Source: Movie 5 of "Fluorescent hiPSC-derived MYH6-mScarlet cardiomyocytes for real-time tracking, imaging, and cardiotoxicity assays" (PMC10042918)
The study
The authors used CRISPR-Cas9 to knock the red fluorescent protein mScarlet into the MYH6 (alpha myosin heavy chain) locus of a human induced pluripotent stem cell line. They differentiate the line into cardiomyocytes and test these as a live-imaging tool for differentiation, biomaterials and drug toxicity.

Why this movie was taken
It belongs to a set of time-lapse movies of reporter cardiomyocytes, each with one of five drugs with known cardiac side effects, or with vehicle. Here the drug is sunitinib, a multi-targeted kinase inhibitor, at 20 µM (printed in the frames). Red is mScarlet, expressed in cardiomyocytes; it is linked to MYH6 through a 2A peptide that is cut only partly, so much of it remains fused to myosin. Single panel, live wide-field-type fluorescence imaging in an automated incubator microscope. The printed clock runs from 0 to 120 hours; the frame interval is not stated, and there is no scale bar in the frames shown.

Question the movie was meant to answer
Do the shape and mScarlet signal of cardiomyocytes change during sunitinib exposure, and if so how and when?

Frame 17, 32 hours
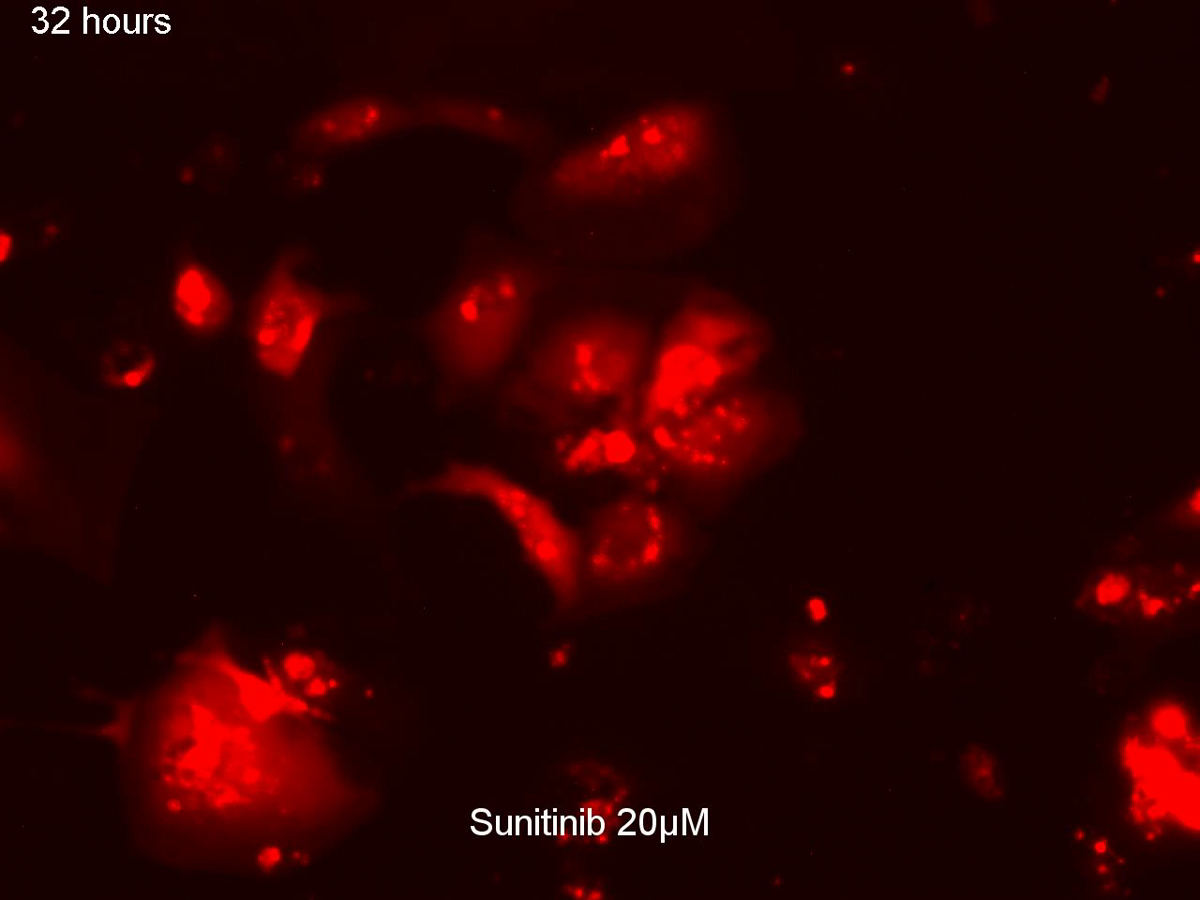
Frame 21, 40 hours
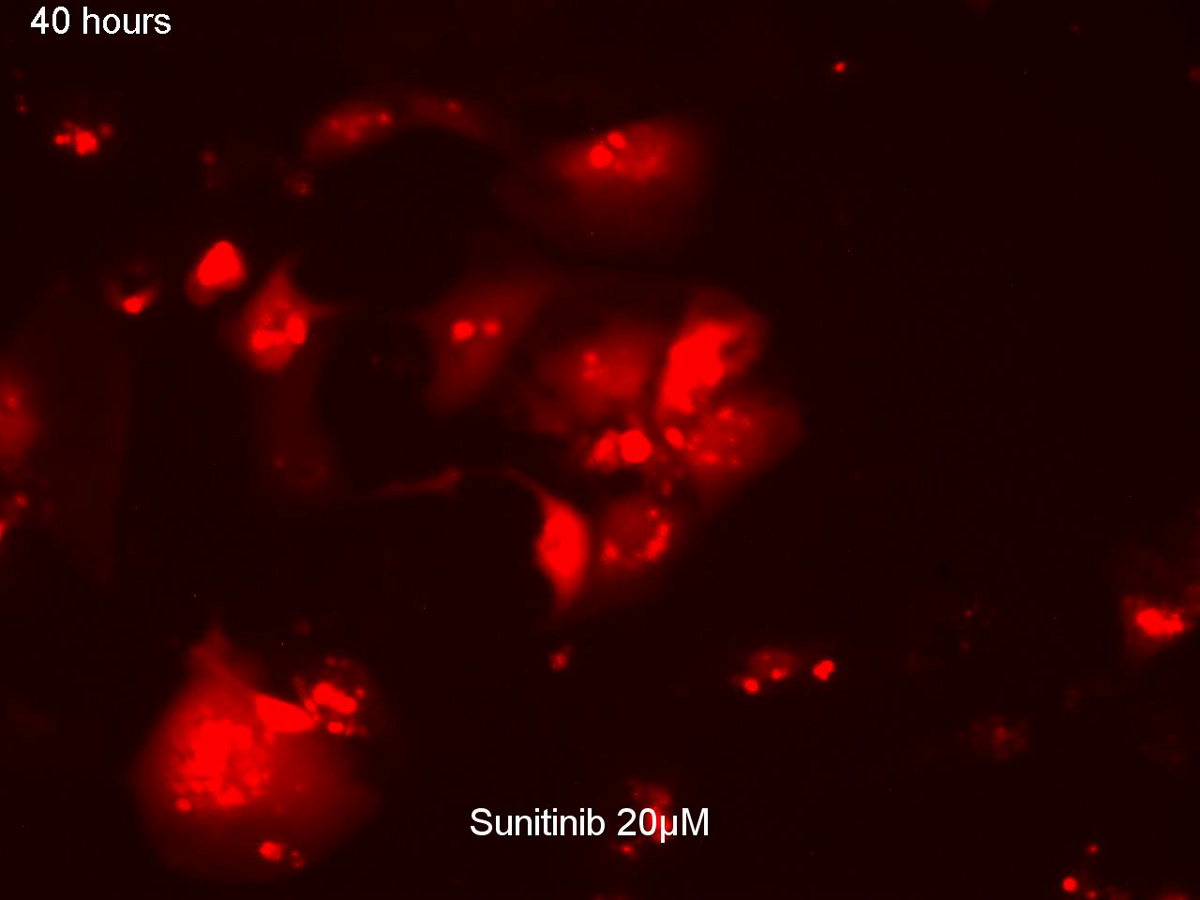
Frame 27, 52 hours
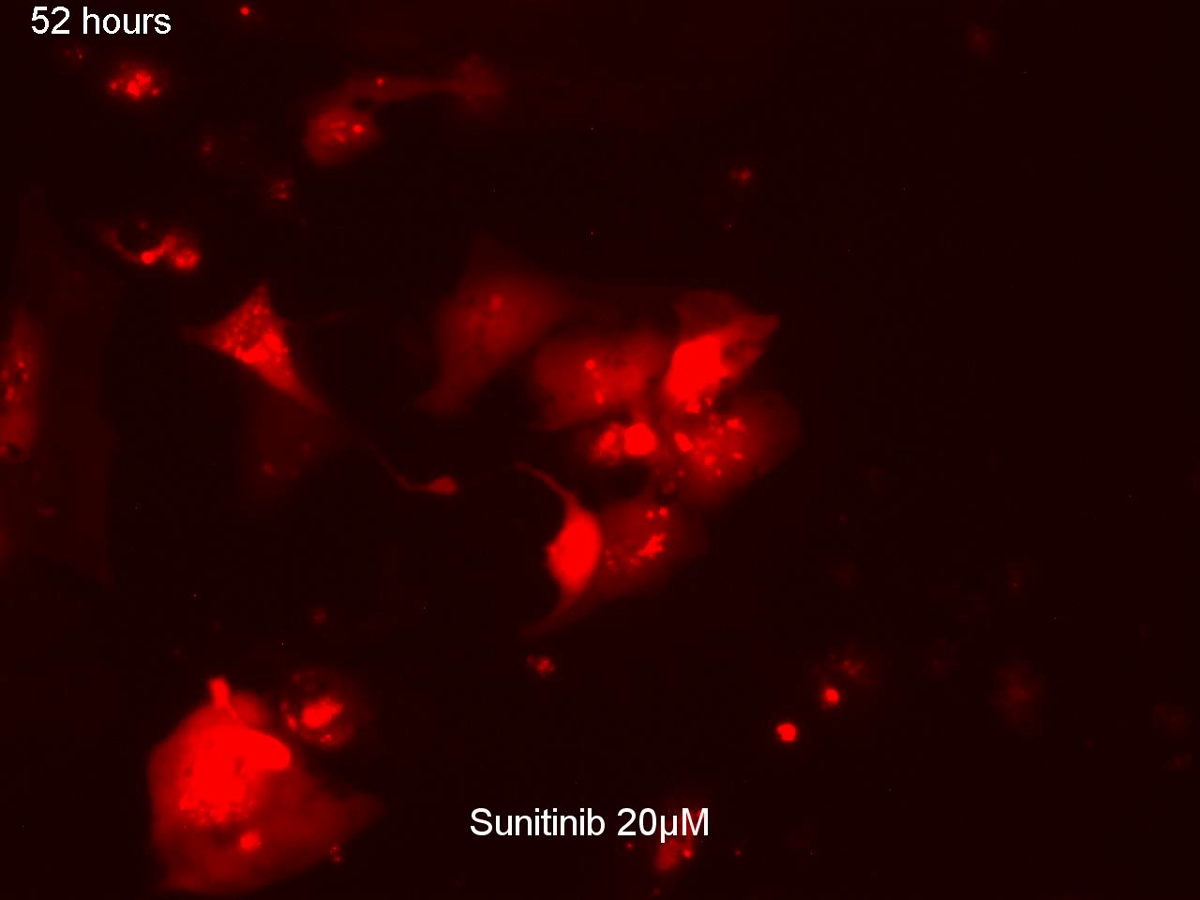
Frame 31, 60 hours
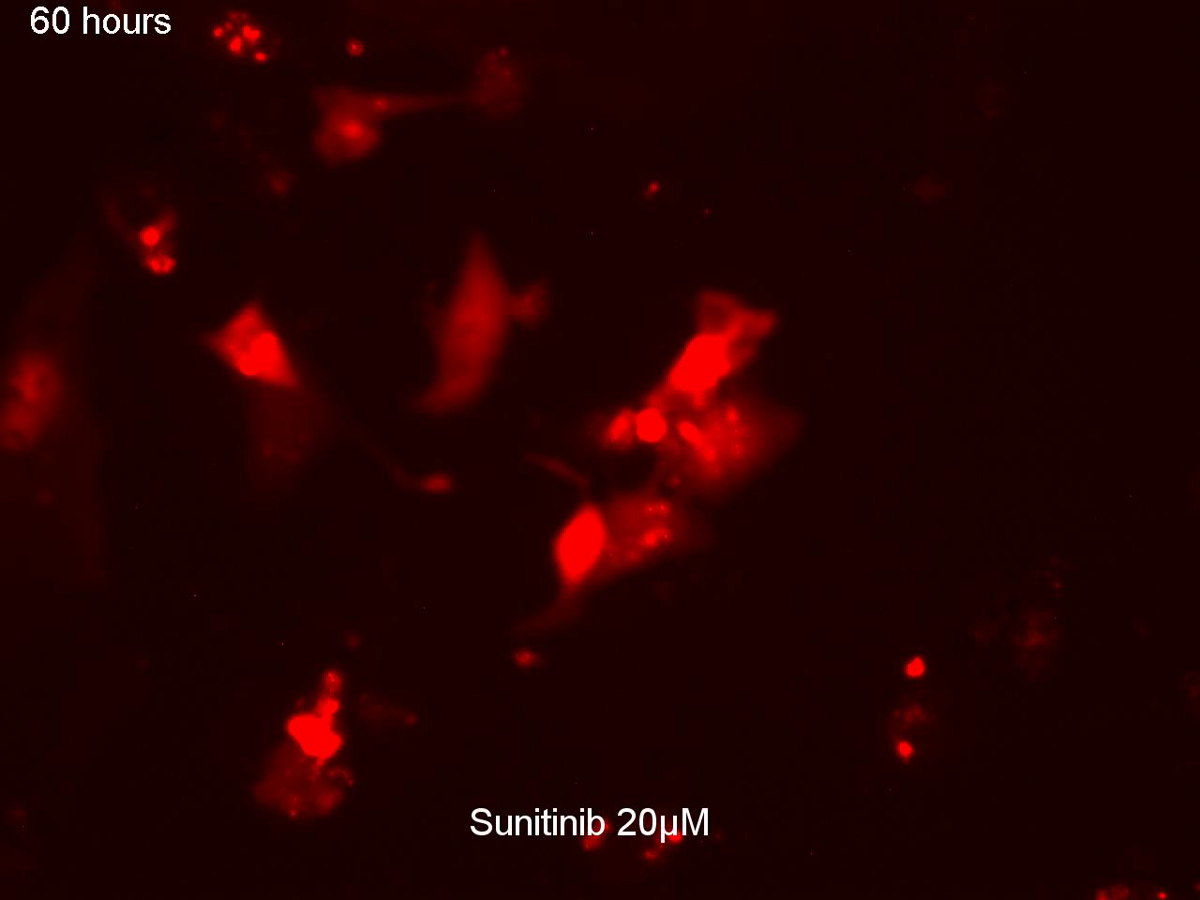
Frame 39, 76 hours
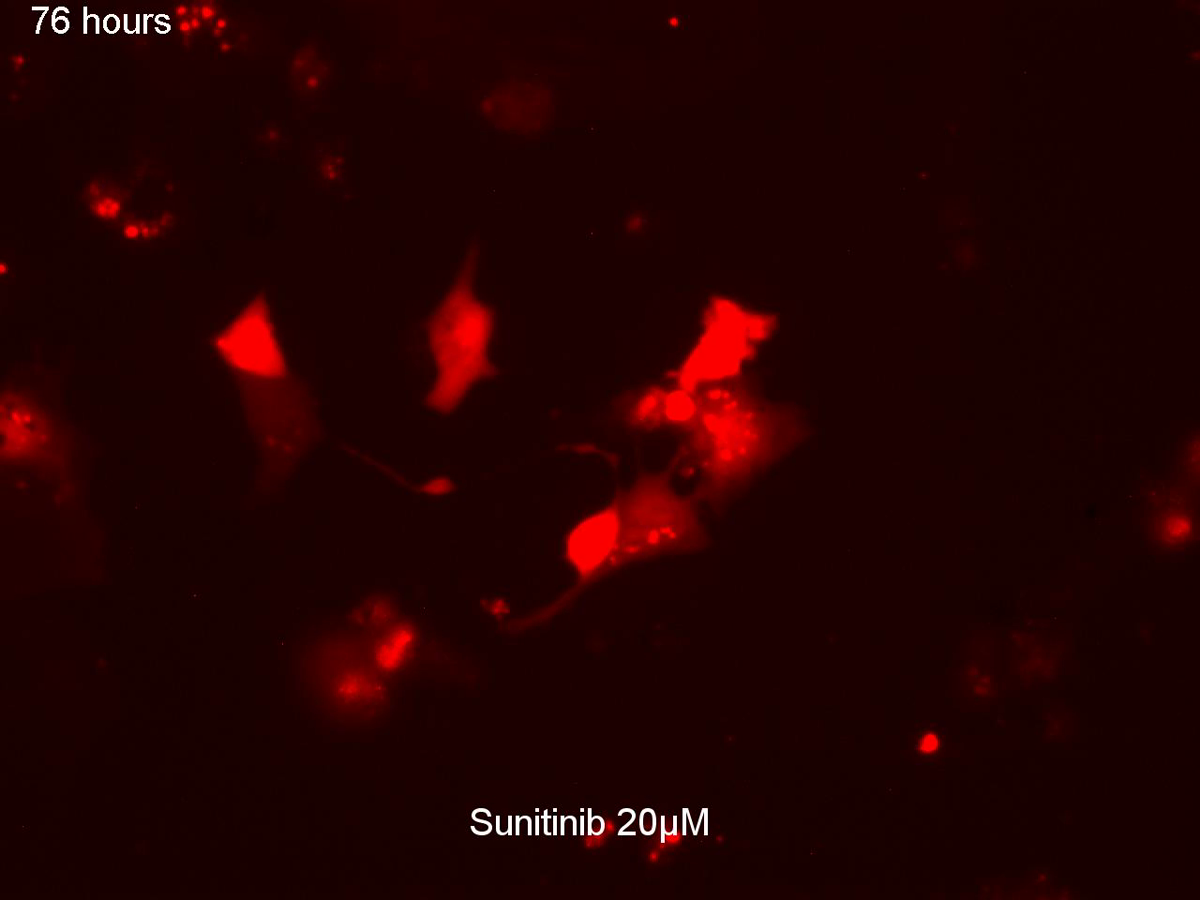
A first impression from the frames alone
A stranded, beaded process persists for about 40 hours after losing its visible link to one cell, then vanishes when the cells at its other end round up. Seen: as the crescent cell draws in, a strand with a small swelling stays behind. Its last faint link to the crescent is lost by about 52 h. The bead stays almost fixed until 82 h, joined by a thin line to the dim and triangular pair, and is gone at 84 h when that pair rounds. The bead looks brighter than the much larger spread body of the dim cell. Established: detached cytoplasm normally needs a membrane and energy supply to hold soluble protein for long, and retraction fibres usually break or are resorbed. Inference: either the strand always belonged to the left-hand cells and only overlapped the crescent, or a cytoplasmic fragment rich in mScarlet was handed from a bright cell to a dim one. Transfer through a bridge would be a new fate for reporter protein in injured cardiomyocytes, and would mean that a cell's signal is not always its own expression.

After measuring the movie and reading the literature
A pinched-off cell tail lasts about two days
In one case, the far end of a drug-poisoned heart muscle cell's tail appears to have stayed behind as a bright bead tethered to a neighbour, showed no loss of fluorescence for about 40 hours, and vanished when that neighbour rounded up.

The tests that would settle this case, a membrane label, a nuclear dye, bleaching and faster imaging, cannot be run on this movie. Everything below rests on one strand in one field.

Under 20 uM sunitinib, a bright crescent-shaped cardiomyocyte draws itself in between 24 and 36 h. The far part of its tail does not follow. At 36 h a tapered swelling sits where the tail was at 32 h, with similar brightness, while the part nearer the crescent has thinned about eightfold. This continuity is the best evidence that the bead is the crescent cell's own cytoplasm rather than a process of the left-hand cells. About half of the signal in that stretch does leave by 40 h, so the tail is only partly left behind.

Over the next 40 h the swelling rounds up: its outline halves and its peak rises. Signal within its contour stays at 29-35 thousand units, but a fixed aperture rises by 25-40%. It therefore does not drain; whether it is sealed or slowly filled is unknown. The tether on its left lengthens as the dim cell's margin retreats, and its anchor travels with that margin. The visible attachment does change. The crescent link is not clearly severed by 52 h: it nears noise by 60 h, yet a faint line shows at 76 h.

Between 80 and 84 h the dim and triangular cells round, the right-hand cluster collapses, and the bead goes, with under 2% of the signal left by 88 h. The image does not jump or lose focus. Whether the bead burst, floated off or was pulled into the rounding cell cannot be told. The dim cell shows no lasting gain from 36 to 80 h, but its scatter is as large as the bead.

The exact event recurs in 0 of 5 other movies. Strands with swellings appear in doxorubicin and amiodarone, partly in astemizole, and were not seen in sorafenib or vehicle, one field each. Some of those swellings are cell bodies, so a small separate cell remains possible here. No drug effect can be claimed.

The source paper reports vacuolation and myofibril loss and does not mention strands; Fig. 7B shows this field but not the bead usefully. The images inside its Word supplement could not be opened. Swellings on left-behind tethers are known, though smaller; nanotubes form as cells pull apart; transfer from cardiomyocytes is published. Reporter handover is neither shown here nor new in principle. What remains is one example of an unusually large retained tail fragment.

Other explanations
1. Process of the dim or triangular cell from the start, overlapping the crescent (about 14%). For: at 52 h the triangular tip lines up with the strand; the bead vanishes when those cells round; a slow rise in bead signal could be inflow from them. Against: at 28-32 h the tail is continuous with the crescent and fades toward the dim cell; the left tether lengthens only as the dim margin retreats.
2. Small separate cell, possibly nucleated (about 10%). For: cell- or nucleus-sized; some 'beads' in doxorubicin and amiodarone are plainly cell bodies. Against: no hump in the tail before 36 h; no debris left after loss, unlike the rounded pair.
3. Substrate-bound debris (about 3%). Against: smooth outline tethered to cells, disappears with them.
4. Real handover through an open bridge (about 3%). Against: no bead decline, no clear dim-cell gain. Not excluded for amounts below about 20k units.
5. Migrasome or apoptotic beaded protrusion: far larger than 0.5-3 um or 1-4 um, and present about 48 h before the collapse. Poor fit.
6. Imaging artefact: duplicate pairs, compression and background steps exist, but no shift or focus change explains appearance or loss. Compression limits the right-link reading.

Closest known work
Nearest: PMC11234280 (passages opened): cardiomyocyte CD9-EGFP vesicles pass to non-expressing cells along actin nanotubes, seen by time-lapse. Same: a cardiomyocyte's fluorescent product can appear in a neighbour, so the claim that signal is not always own expression has precedent. Different: vesicular membrane tag, neonatal mouse, proven donor and recipient.
PMC5833423 (passages opened): mitochondria move in membrane nanotubes between rat cardiomyocytes and myofibroblasts and protect distressed cardiomyocytes. No retained tail bead in the passages read.
PMC13237313 (passages opened): review naming cell dislodgement, cells in contact pulling apart, as a route to nanotubes. Same geometry.
PMC11473597 (passages opened): migrasomes on retraction fibres, 0.5-3 um, attached for several hours. Same: swelling on a left-behind tether. Different: about ten times smaller.
PMC4490561 (passages opened): beaded protrusions of apoptotic monocytes, 1-4 um beads, late in apoptosis.
PMC8493690 (abstract opening only, not opened): sunitinib sarcomere disruption in iPSC-cardiomyocytes.
Left as new: only the large size, about 40-h persistence, and change of visible attachment, in one example.

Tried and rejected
First reading 'total bead signal is constant, so the parcel is closed': withdrawn, because a fixed aperture shows a 25-40% rise (a check against). Mass balance at 80-84 h: too noisy, partly saturated. Early rise in dim-cell signal (183k at 32 h to 227k at 44 h; also the lower box) coincides with loss from the tail box, which would favour transfer; but it falls back to 203k at 48 h and follows background steps between 24 and 28 grey levels, so I do not read it as transfer. A reference cell beside it drifts 776-876k at 60-104 h, showing the normal fluctuation. Ridge-length count of strands also picked up cell edges; it gives no valid drug-versus-control test, and control comparison is visual only. The doxorubicin bead at (260,400) keeps 147-201k for 72 h, then drops to about half as it fragments and its strand pearls; its peak is near saturation and it looks like a whole small cell at 0 h, so it is an analogue, not a replicate. Left-tether width was unreliable. Searches for pearling and long-lived cytoplasmic fragments gave no closer match.

